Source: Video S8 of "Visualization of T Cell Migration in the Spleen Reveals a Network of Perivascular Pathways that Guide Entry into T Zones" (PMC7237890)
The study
The authors use intravital two-photon microscopy of the surgically exposed spleen in anaesthetised mice to study how circulating T cells move between the red pulp and the T zones of the white pulp, and which molecules are involved.

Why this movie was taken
It tests the role of the chemokine receptor CCR7. It has two examples shown one after the other, each filmed 24 h after cell transfer into hCD2-DsRed mice, whose own T cells are red and serve as landmarks. Example 1: transferred Ccr7−/− T cells are green; the T zone is labelled; scale bar 20 µm. Overlaid trajectory lines are purple for cells moving away from the T zone and cyan for cells moving toward it. Example 2: wild-type (white) and Ccr7−/− (green) T cells transferred together, 84-µm z-projection; drawn lines outline vessel-associated T cell paths ("PT-tracks") connected to a T zone. It ends with a time projection, which sums positions over time and is not a single moment. Stacks in the study were taken every 15–30 s; elapsed time is given as min:sec.

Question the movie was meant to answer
How do T cells lacking CCR7 move and distribute relative to the paths and the T zone, and do they differ from wild-type cells?

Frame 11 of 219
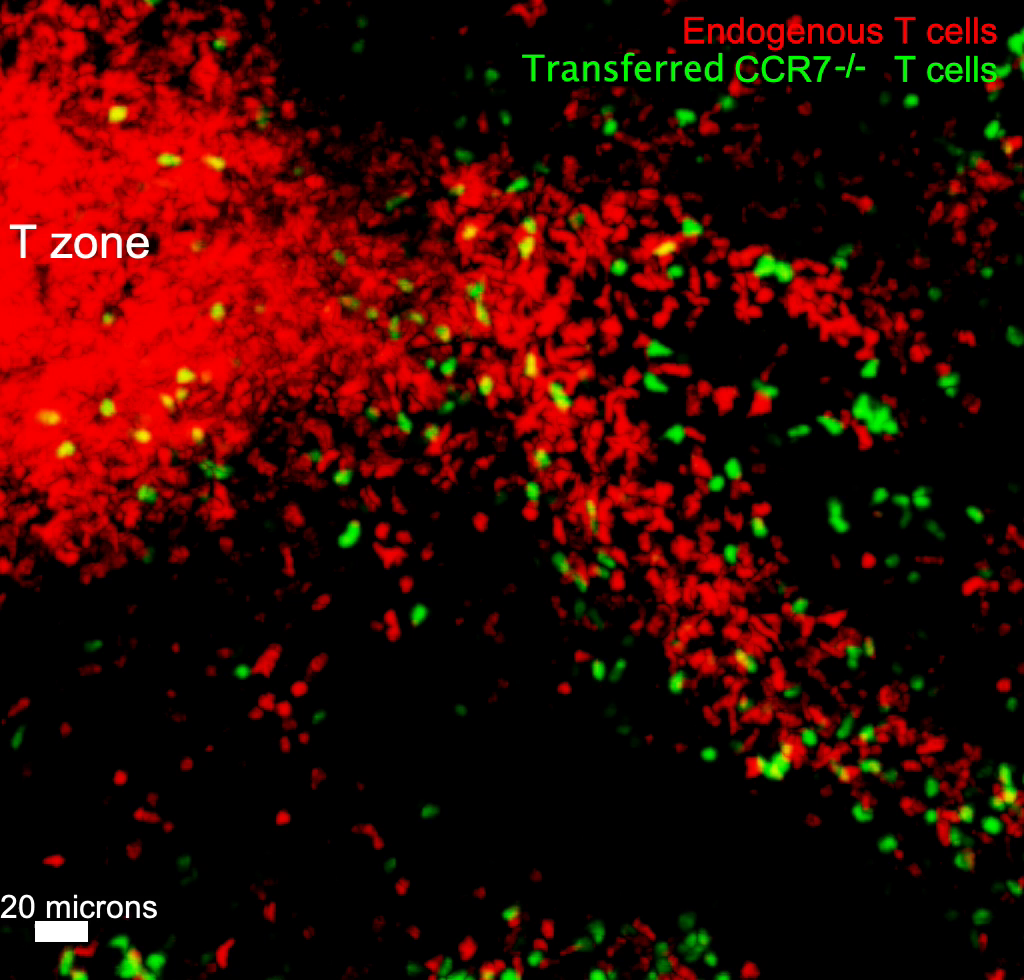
The spleen filters blood through its red pulp and houses T cells in the white pulp T zone, where they scan dendritic cells for antigen. Blood-borne T cells must cross from one to the other. Stromal cells of the T zone are known to make CCL19 and CCL21, the ligands for CCR7, so this receptor is a good candidate for guiding T cells in, holding them there, or both. The experiment removes CCR7 from the transferred cells only, leaving the host's DsRed T cells to mark the normal route.

Host T cells pack the T zone almost continuously, and from its edge they extend as a dense, forked strand into the surrounding red pulp, with only scattered cells elsewhere. The strand is probably a vessel-associated path, although no vessel is labelled. At 24 h after transfer, Ccr7−/− T cells lie along and beside this strand, cluster near its far end, and dot the red pulp. A minority lie over the T zone, their signal mixed with that of host cells, so CCR7 loss does not appear to exclude them completely, though overlap in depth could mimic entry. A single frame cannot separate poor entry from poor retention, and this example has no transferred wild-type cells for comparison.

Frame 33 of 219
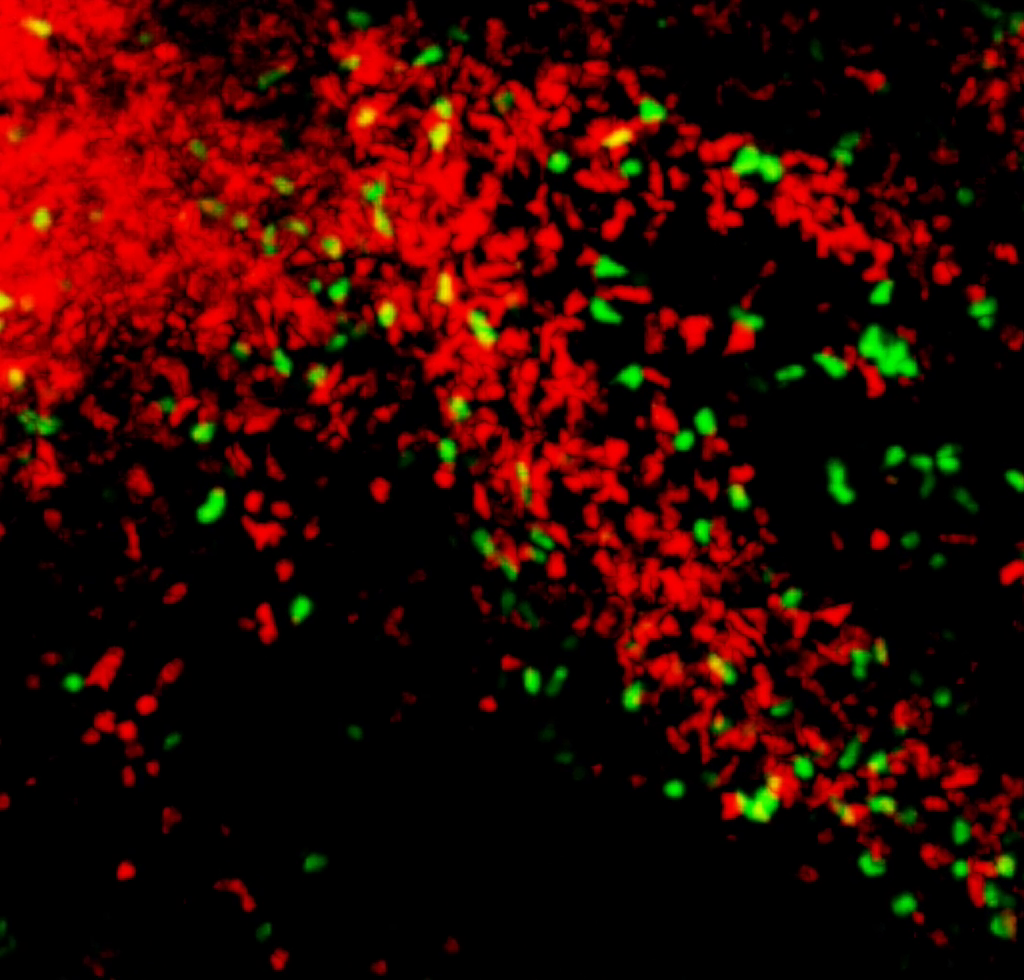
The T cells have not moved over this interval. Every Ccr7−/− cell keeps the same shape and the same host neighbours while the view enlarges, so this is a zoom into a held time point, and the apparent outward shift of cells says nothing about migration.

The closer view does show how the two populations mix. Within the strand, Ccr7−/− cells sit singly among tightly packed host T cells, and several are elongated or wedge-shaped, as crawling T cells often are, though a still cannot confirm motility. Their presence here suggests that reaching the path does not strictly require CCR7. Between the strand's two arms, by contrast, small groups of Ccr7−/− cells lie where host cells are sparse. This could reflect weaker recruitment to the path or cells that have left it. Host cells are an imperfect control, since they have been resident for longer and are far more numerous.

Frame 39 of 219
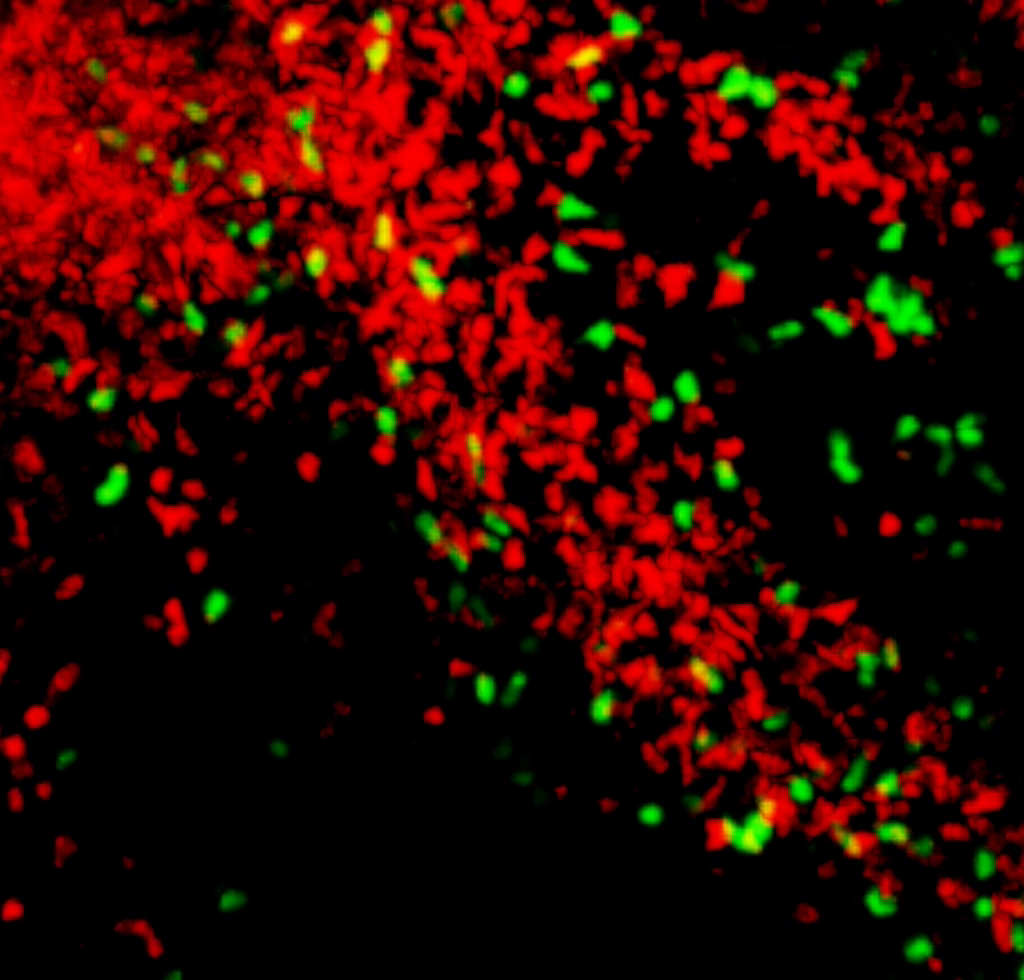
The T cells still have not moved: every Ccr7−/− cell keeps its shape and its host neighbours, down to the pair of wedge-shaped cells beside the strand and the large cluster between its arms. The view is only enlarging further on the same held moment, so nothing can yet be said about speed, direction or turning.

The enlargement centres on the strand and keeps only the tip of the T zone in view, so it is suited to testing how cells travel along the path rather than what happens inside the T zone. The thick host-packed trunk where the strand's arms join is not itself the labelled T zone, although it leads to it. Ccr7−/− cells are present along the strand, in this trunk and beside the T zone tip, so some have come close without the receptor. If CCR7 mainly guides the last step inward, such cells should wander or turn back here. If it mainly holds cells inside, they should enter and then leave. Only tracks over time can distinguish these.

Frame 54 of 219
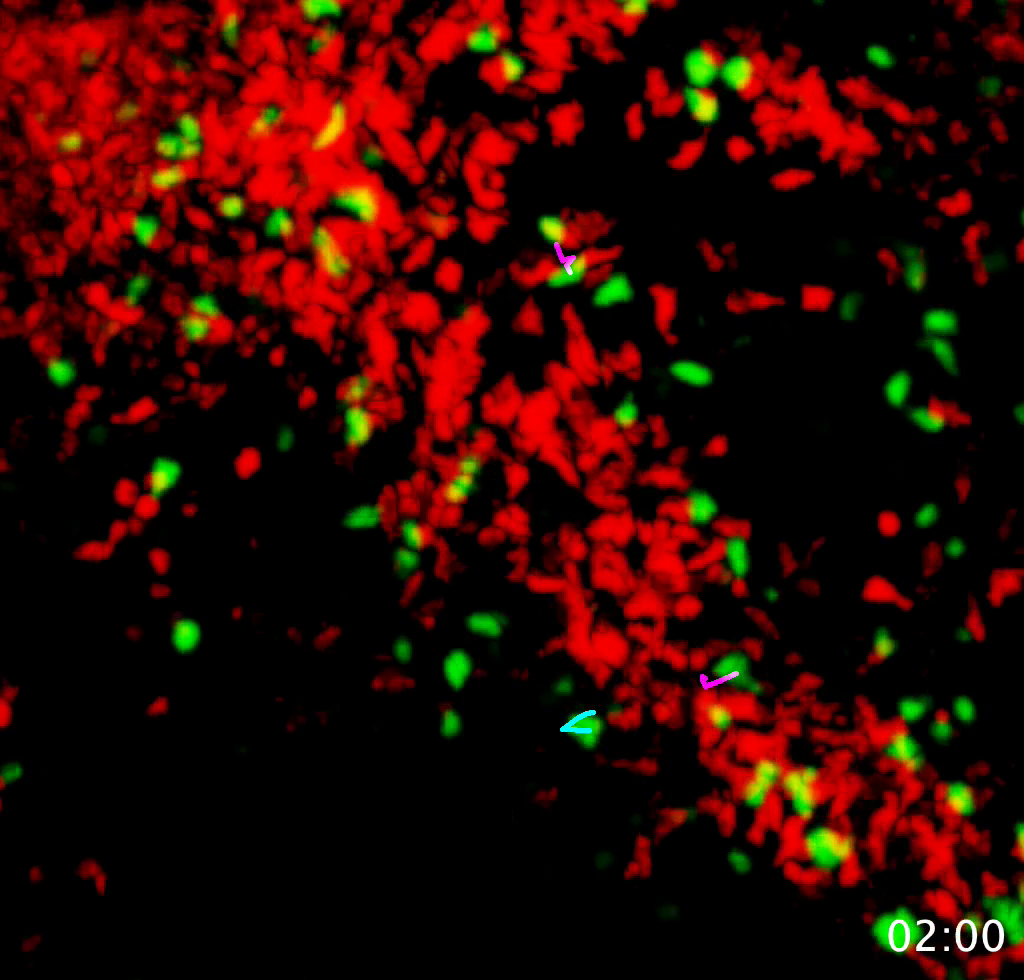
The Ccr7−/− T cells are crawling, so losing CCR7 has not stopped them moving. The clock advances two minutes, and the large cluster between the strand's arms has broken into separate cells; some may instead have left the imaged depth. Host T cells rearrange throughout the strand too, so both populations appear motile there.

The three tracked Ccr7−/− cells turn or shift only locally. One beside the strand's trunk, the nearest of the three to the T zone though still some 90 µm from its tip, and another deeper along the strand each end about 7 µm farther from the T zone. The third, at the strand's edge, steps outward and doubles back, with little net gain despite its "toward" label, which probably describes its whole path. Wandering without strong guidance would fit, but normal T cells also turn often, and two minutes of three selected tracks cannot show a bias.

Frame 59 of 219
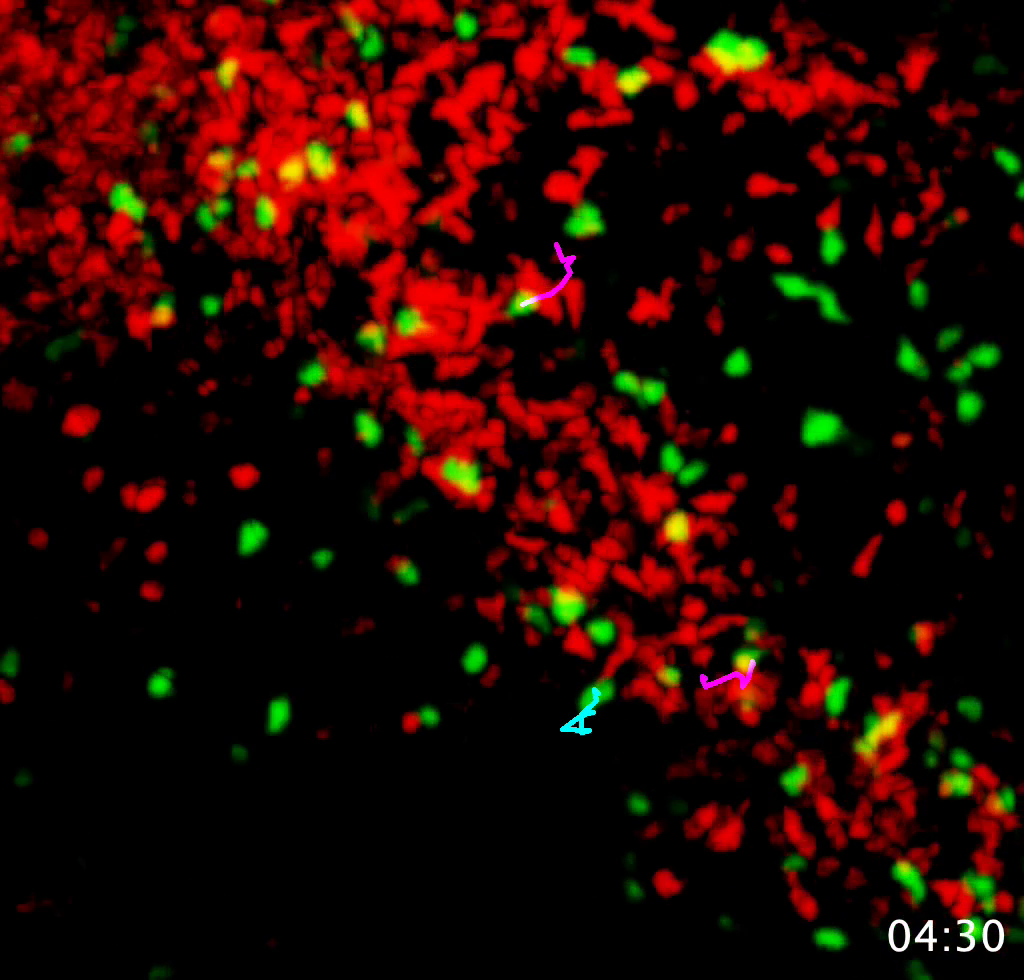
The Ccr7−/− T cells are crawling in different directions at different speeds, so motility persists without CCR7, but these tracks share no common heading. The tracked cell nearest the T zone makes the steadiest run: it curves from the sparse region onto the host-packed strand, covering roughly 14 µm in 2.5 min on the earlier scale. That run is mostly across the strand rather than away from the T zone, despite its "away" label. The deeper cell barely progresses, zigzagging within a few micrometres. The third now climbs about 10 µm toward the strand and T zone, which makes its "toward" label easier to understand.

Cells lacking CCR7 can therefore join the path and move inward at least briefly, probably guided by adhesion to its scaffold or by other cues, though chance would also produce such steps. Many untracked Ccr7−/− cells remain between the strand's arms. These tracks show no entry into the T zone, leaving the final step untested.

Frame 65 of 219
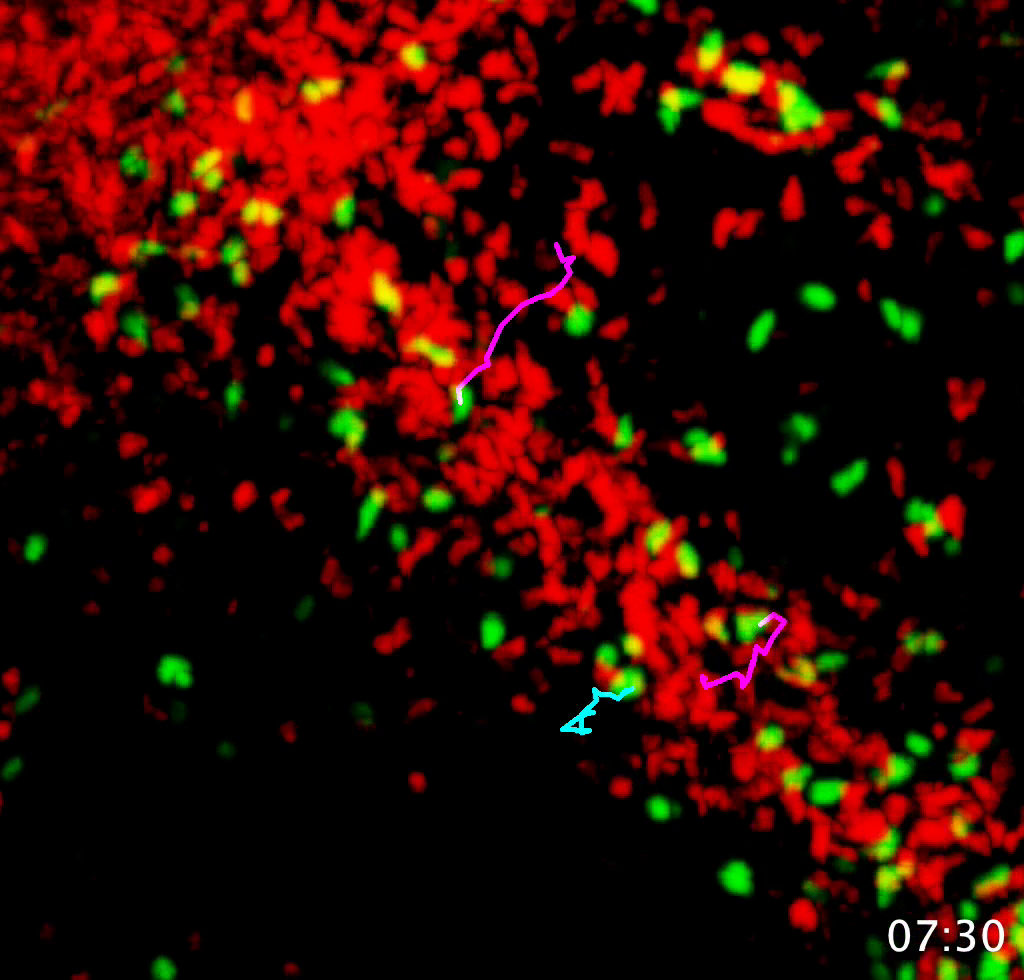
The Ccr7−/− T cells keep crawling within and beside the strand, but the tracked cells run, stall and turn rather than advance along it. The tracked cell nearest the T zone penetrates further among the packed host cells, about 28 µm in three minutes, moving quickly for about a minute, nearly stalling, then resuming. Its path still runs mainly across the strand. The deeper cell steps toward the strand's edge and reverses, and the third moves about 9 µm sideways into the strand, so its earlier climb toward the T zone has not continued.

The migration machinery and contact with the path therefore seem usable without CCR7, while sustained inward progress is missing from these tracks. Probably these cells lack a directional cue such as a CCL19/CCL21 gradient, but crowding and ordinary turning could produce similar short paths. Some Ccr7−/− cells still overlie the T zone, and no tracked cell enters it.

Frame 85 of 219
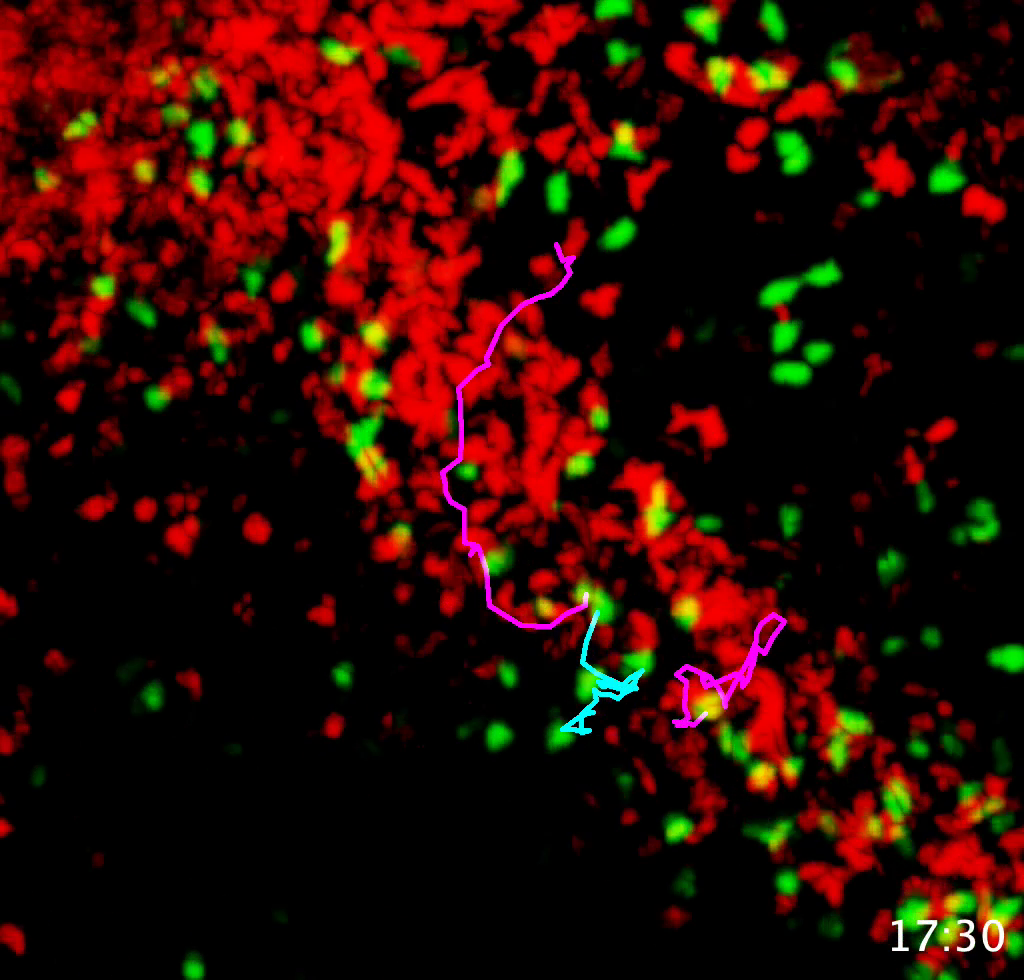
Ccr7−/− T cells now travel along the strand in both directions, so the path seems to offer a usable substrate without setting a common heading. The tracked cell that began nearest the T zone crosses to the strand's opposite margin by about 09:00, slows until about 14:00, then runs on along that margin. It ends roughly eight cell lengths farther along the strand, so its "away" label, which I had questioned, now fits. The "toward" cell shuttles in place for most of the interval, then makes a short run toward the T zone in the last 90 seconds, ending beside the outgoing cell. The deeper cell loops back close to where its track began.

These opposite headings in one small region argue against a strong shared cue acting on Ccr7−/− cells. Probably the path's scaffold guides them while CCR7 normally supplies inward bias, but the tracks were selected and lack wild-type comparison. None enters the T zone.

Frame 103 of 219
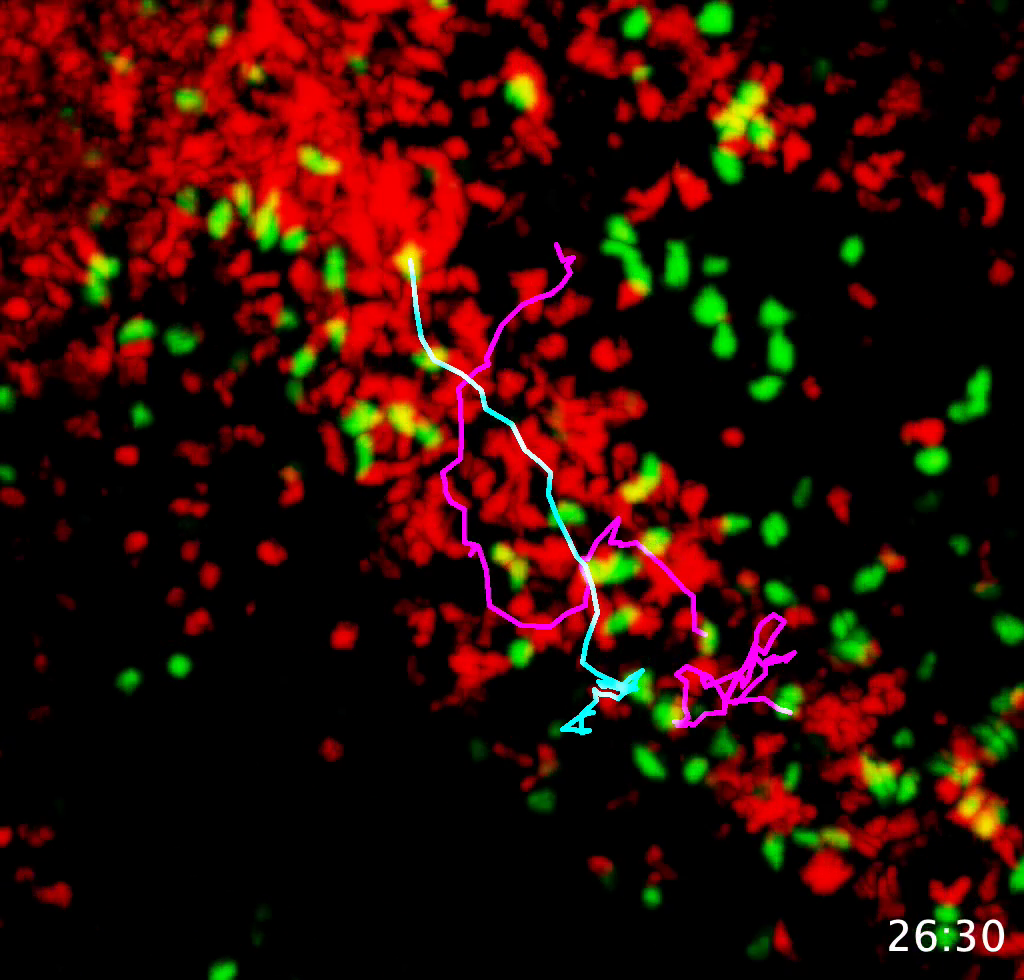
A T cell lacking CCR7 makes a sustained run toward the T zone, so inward travel along the path does not strictly require this receptor. The "toward" cell, which had mostly shuttled in place, advances about 100 µm through the host-packed strand in nine minutes, roughly 11 µm per minute, with little pausing or reversal. It ends in the thick trunk of host T cells where the strand's arms join, still some 60 µm from the tip of the labelled T zone, so this is travel along the path and not entry. The run weakens my earlier suggestion that CCR7 loss prevents sustained inward progress.

The outgoing cell first steps inward until about 22:00, then turns and resumes its course away. The deeper cell keeps recrossing one small patch before edging outward.

Probably the path's scaffold channels persistent crawling in either direction, and CCR7 would bias which direction wins or hold cells after arrival. Other attractants could also have drawn this cell inward. Selected tracks cannot show how often such runs succeed.

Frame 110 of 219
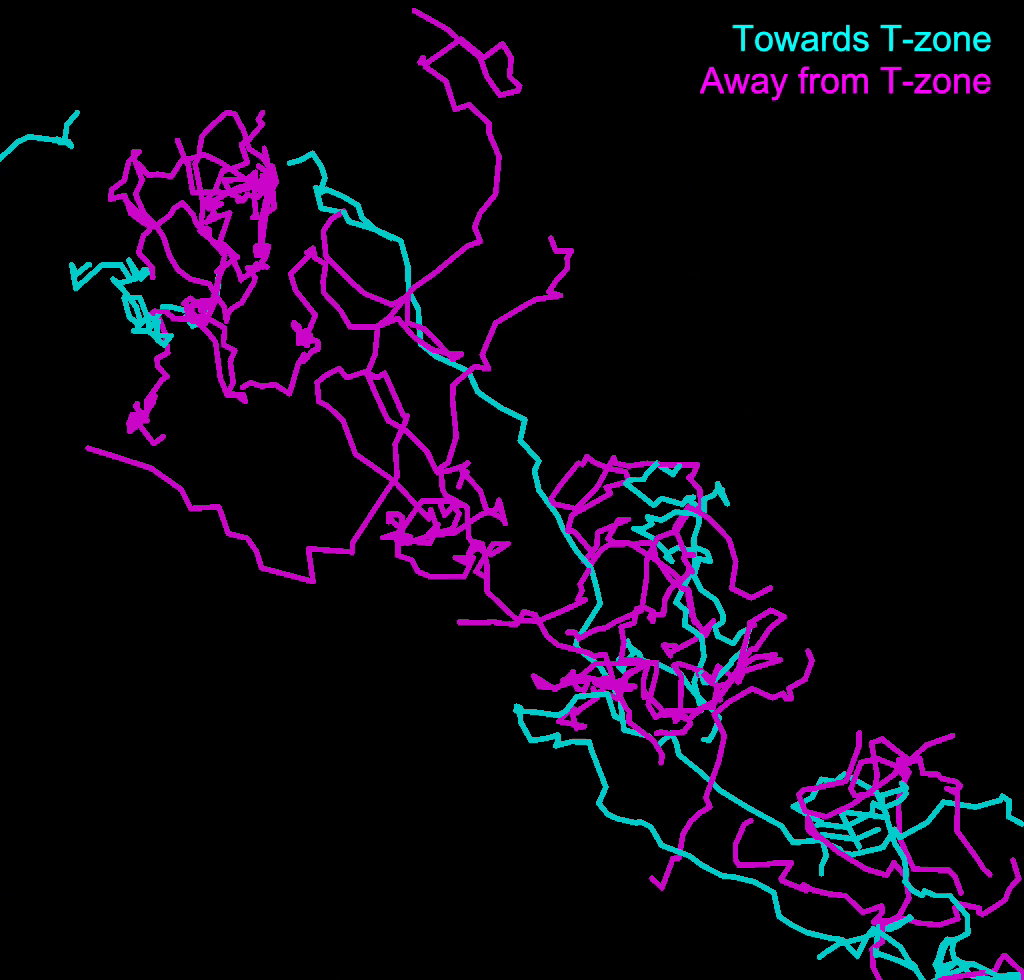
Ccr7−/− T cells can crawl far inward along the path, but their tracks show no consistent inward flow. The "toward" cell continues about 28 µm from 26:30 to 29:30, ending among densely packed host T cells of the strand's trunk. It is still roughly 30 µm short of the T zone tip as labelled at the start, so it has not clearly entered. The deeper cell keeps circling its small patch.

The collected tracks then show many paths along the same corridor, with more than twice as much path classed as moving away as toward. Near the T zone tip almost all are "away", and many are tangled there; only one short "toward" track lies over the tip itself. Two other long "toward" paths lie farther out, and neither reaches the T zone. For many tracks of both classes the label may rest on little net displacement.

This fits crawling channelled by the path's scaffold with the CCR7-dependent inward bias missing, possibly combined with poor retention. However, cells starting near the T zone have more room to move outward, and wild-type tracks are needed to show that the imbalance comes from CCR7 loss.

